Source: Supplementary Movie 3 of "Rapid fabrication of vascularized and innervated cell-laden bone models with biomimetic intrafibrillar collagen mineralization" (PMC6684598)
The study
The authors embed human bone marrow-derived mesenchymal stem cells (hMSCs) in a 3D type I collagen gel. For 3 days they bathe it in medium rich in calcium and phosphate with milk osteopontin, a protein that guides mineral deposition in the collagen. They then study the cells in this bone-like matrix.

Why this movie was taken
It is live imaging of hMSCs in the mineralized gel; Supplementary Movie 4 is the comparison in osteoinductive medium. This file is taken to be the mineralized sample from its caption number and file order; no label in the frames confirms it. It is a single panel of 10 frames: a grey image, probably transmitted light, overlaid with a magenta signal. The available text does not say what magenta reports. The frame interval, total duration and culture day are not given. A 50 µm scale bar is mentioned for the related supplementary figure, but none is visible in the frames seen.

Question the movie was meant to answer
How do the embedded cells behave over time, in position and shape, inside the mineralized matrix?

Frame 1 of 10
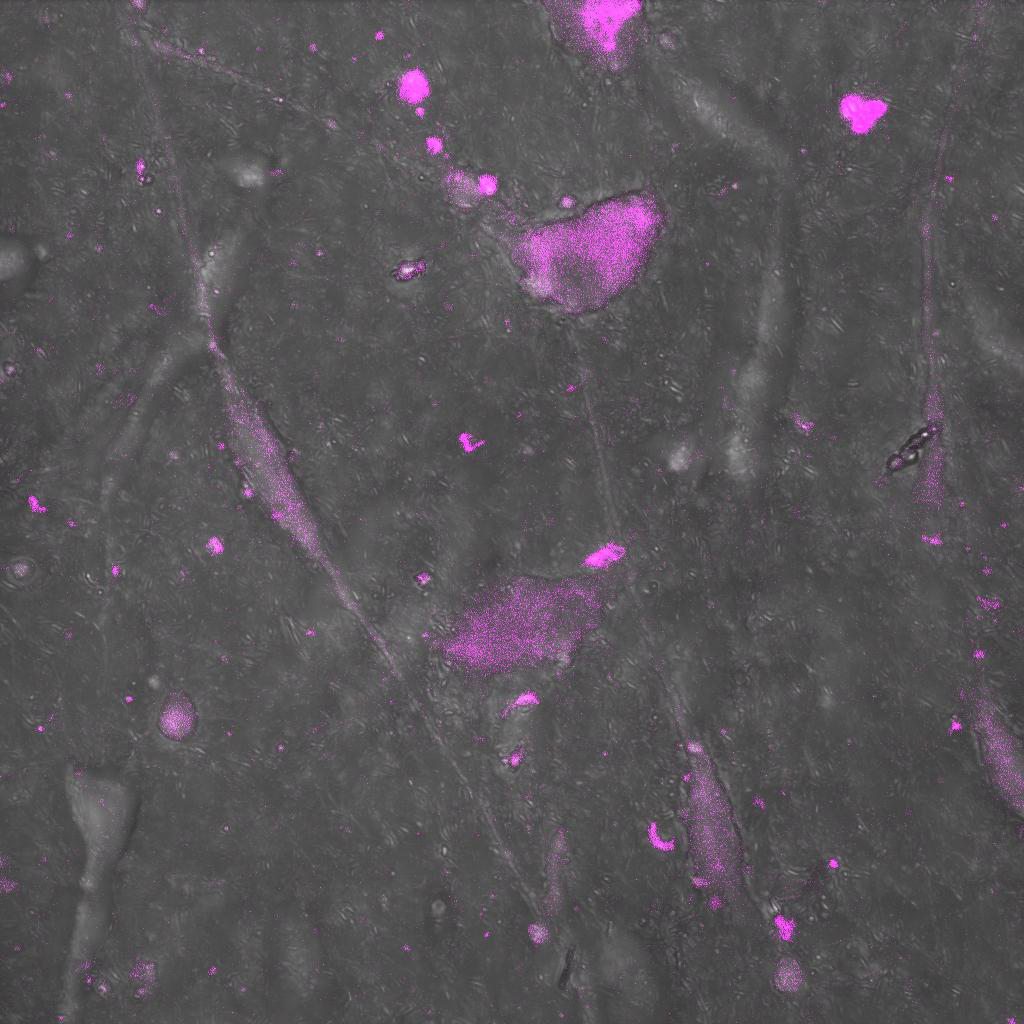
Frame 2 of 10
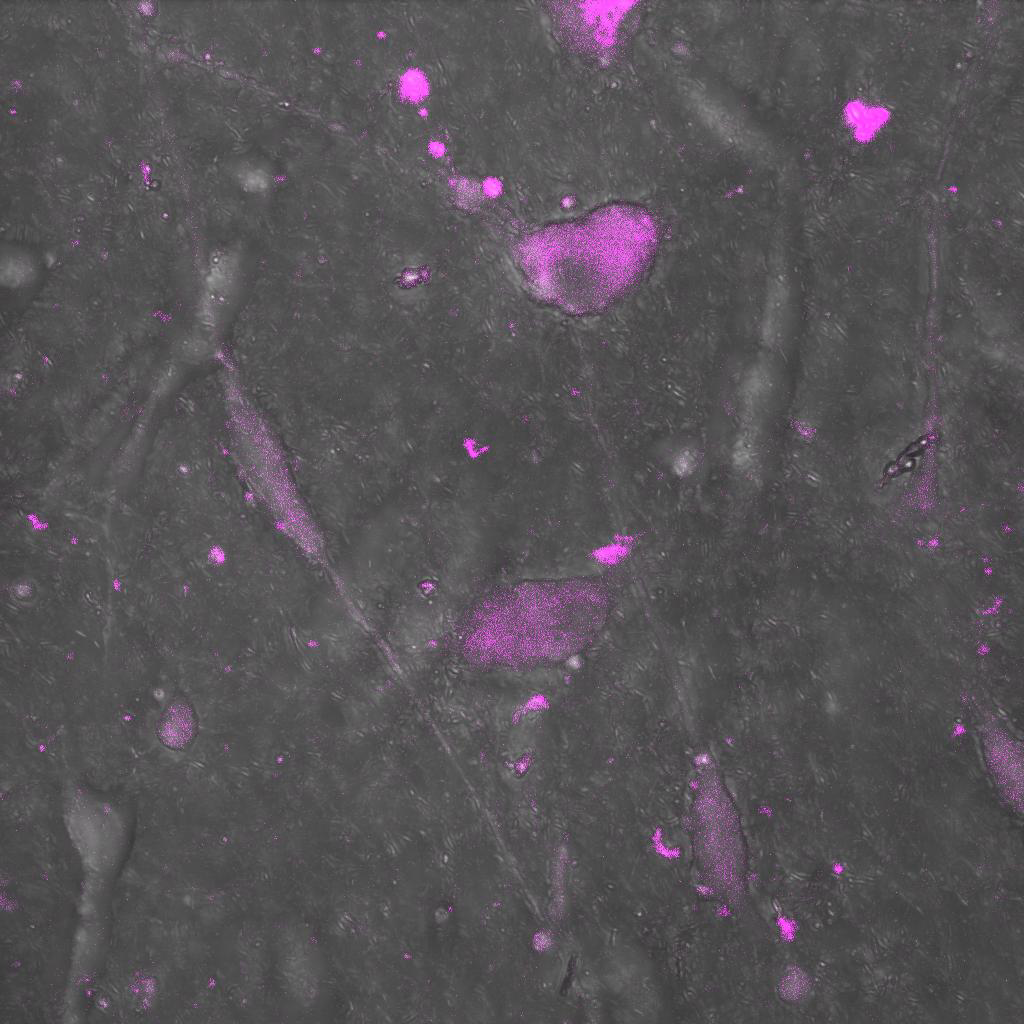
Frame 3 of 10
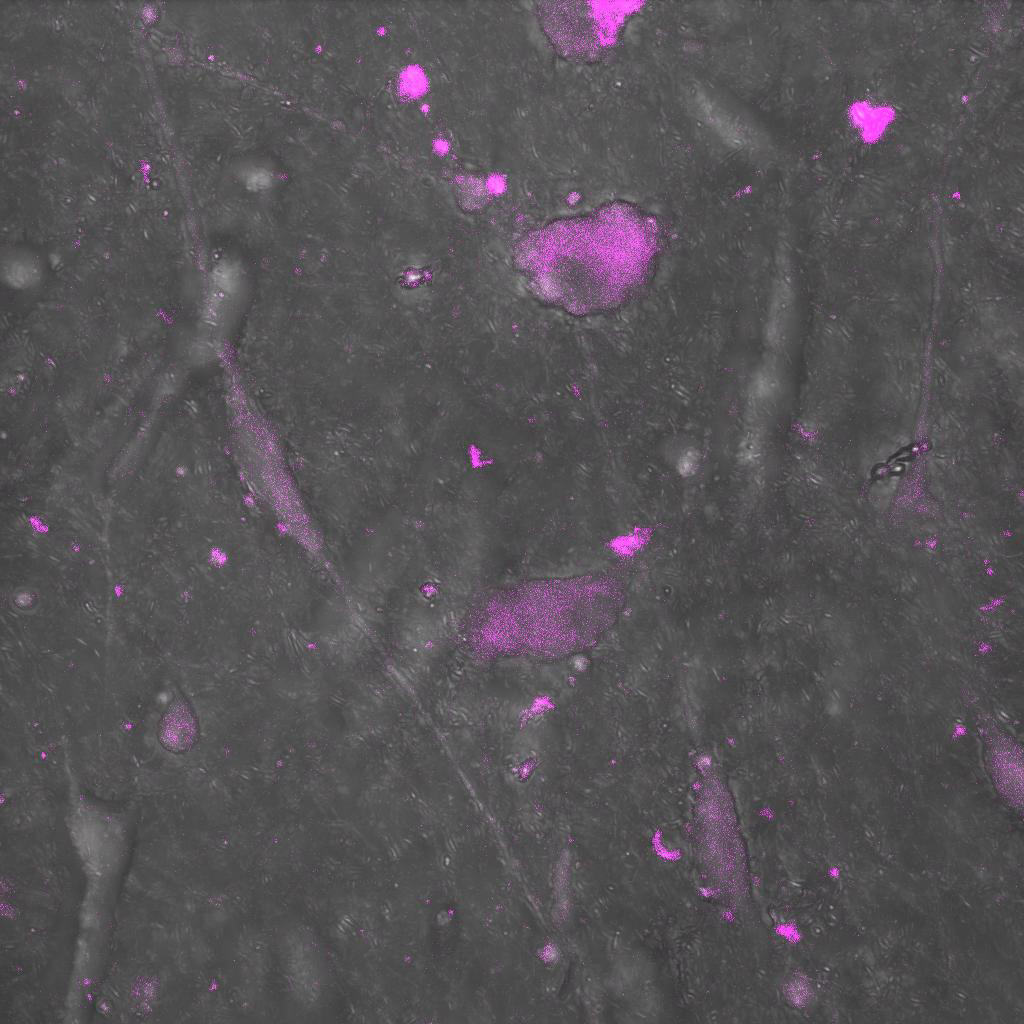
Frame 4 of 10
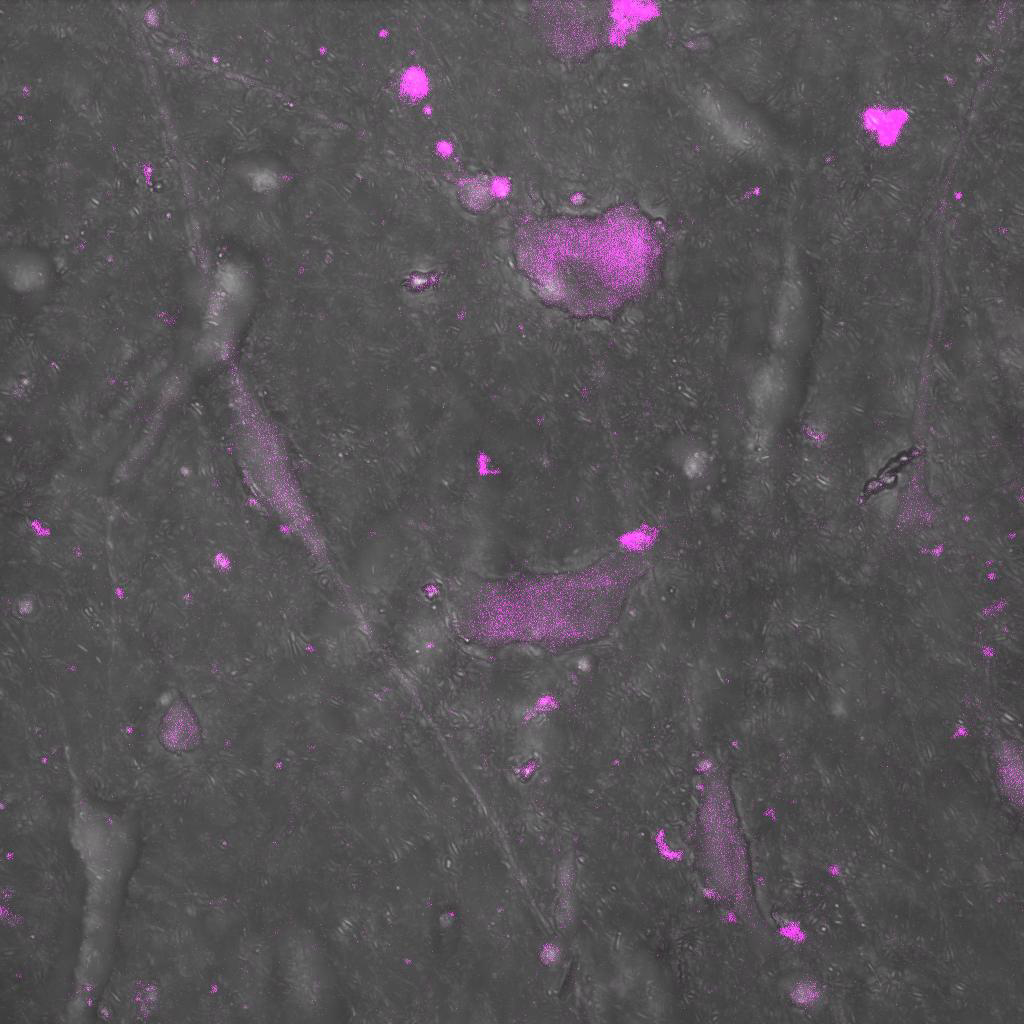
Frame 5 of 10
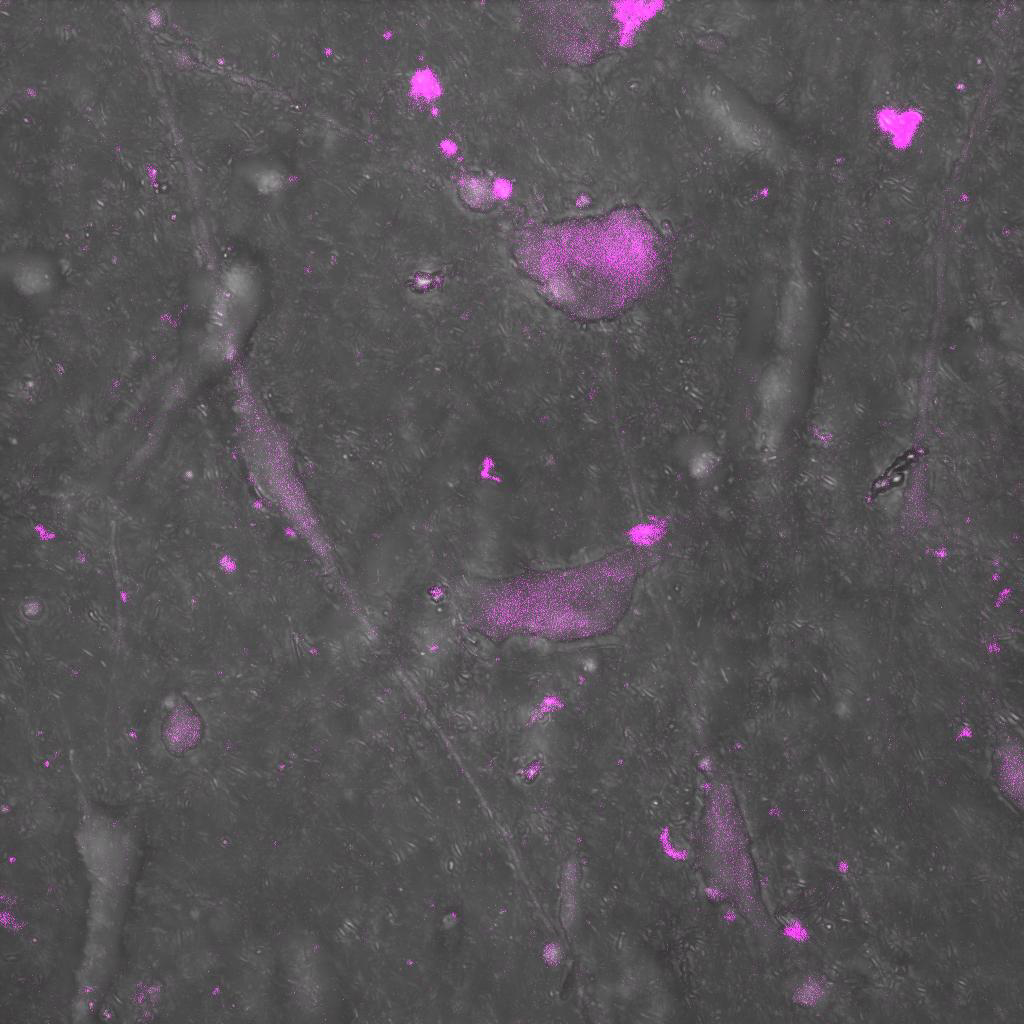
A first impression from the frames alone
Gel ahead of the advancing cell moves away from it, in its direction of travel. Seen: the V-shaped particle, the round body and the lower end of the deep elongated cell all shift the same way as the advancing cell, while the left side and the far-edge dark body show much less net shift. Established: a cell crawling by traction usually pulls matrix ahead back toward itself. Inference: part of the advance may be transport by a moving band of gel, or the cell may be pushing or following matrix that another cell, perhaps the deep one, pulls. The cell still gains on nearby particles, so transport does not explain all of it.

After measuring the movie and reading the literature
Whole picture shifts; cell crawls across it
In this one film the gel in front of a crawling stem cell appears to move along with it mainly because nearly the whole picture shifts down and to the right, while the cell crawls up and to the right through the gel.

The test that would settle the cause cannot be run: there is no cell-free gel, fixed mark, image stack or inhibitor. What follows concerns one cell in one movie.

A stem cell in a mineralized collagen gel crawls toward the upper right over 90 minutes. The first reader saw objects ahead of it move too and suggested that a band of gel carries it, or that gel is pushed or pulled. The objects do shift: the round body by 36 px right and 19 down, the deep cell's end by 40 and 20. But 675 of 677 tracked sites move right and down, in 9 of 9 steps. Gel ahead moves somewhat more than the median site, and 273 of 663 other sites move at least as far. In the upper left 80 of 109 do; in the lower left only 9 of 83, so the reader's comparison holds only there.

The direction claim fails. The tip bead goes right and up, the gel ahead right and down; 0 of 14 sites ahead lie within 30 degrees of the tip's path. They share only the rightward component. Meanwhile the tip halves its distance to the round body, 127 to 61 px.

Some measurements lean the other way. The field is not rigid: gel on the left moves more down and, lower, less right. Gel ahead keeps 4-8 px along the cell's direction after background fits, and 11 px when steps are summed, positive in 7 of 9 steps. Yet 7-17% of other positions match it, stretch across the cell is ordinary and changes sign with the background model, and excess does not follow tip advance step by step (r = 0.03, n = 9, weak). A small local push is neither shown nor excluded. Movie 4 shifts only about 5 px, and no cell advances there; Movies 1 and 2 are electron microscopy.

I favour sample or stage drift with a smooth distortion; bulk gel movement would look similar. The paper's Fig. S17 judges this cell against lines fixed in the picture, and I found no mention of drift. Those lines mix shift with crawling: the tip's 67 px rightward path is about 30 relative to gel ahead, and its 43 px upward path about 61 (arithmetic). That this one cell moves through the gel survives; neighbours are undecided. Forward pushing of collagen is already described in cancer cells (PMC9098560) and sample drift is a known nuisance (PMC10022679).

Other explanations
1. This cell pushes or stretches gel forward: about 7%. For: excess of 4-11 px depending on method. Against: not outside the spread of other positions; front-to-rear stretch equalled at 26-43% of centres and changes sign with a cubic background; no step-by-step link.
2. Other cells contribute by pulling (lower-left or deep cell): about 10%. For: the gradient lies on the left, where elongated cells sit. Against: the deep cell's end moves with local gel (39.7/20.4 against 36.3/22.8); the round body separates from it by 5 px, 63 to 68. No force data.
3. Focus drift with tilted structures: may explain part of the non-uniform field. For: objects change focus; some magenta and grey shifts disagree. One plane cannot exclude it.
4. Traction drawing gel ahead back to the cell: not seen, but 6-7 px scatter (about 2 um) could hide it.

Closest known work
PMC9098560 (opened, passages), nearest: bladder cancer cells in unmineralized collagen; at 10-min lags, protrusions push fibres in the direction of migration and rear fibres relax away. Same: question and sampling. Differs: cell type, matrix, 3D local fields. Left as new, only if a local push were proved: the same in hMSCs in mineralized collagen; this movie does not prove it.
PMC10022679 (opened, passages): sample drift as a common live-imaging problem and its correction. Same kind of artefact.
Seen only as search abstracts or openings: PMC6478854 (fibroblast contraction deforms collagen far away), PMC4909212, PMC3316584, PMC11338266.

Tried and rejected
Integer-pixel tracking: control read 7 for a true 5, so relied on only where subpixel tracking agreed, except the dark body, which has no subpixel check. Affine strains (0.6-1.4%, shear 2.4%): residual rms 5 px, not used as force. V particle as gel marker: rotates and departs by about 20 px from its surroundings, so rejected although it moves more with the cell than gel does. Threshold masks of neighbours: upper large cell -25 to -28 px in dx relative to gel, left spindle -12 to -15, -13 to -19, lower right +2 to +4, -2 to -10; areas shrink and focus changes, so neighbour motility is left undecided. Step-by-step coupling of excess and tip advance: r = 0.03, n = 9.

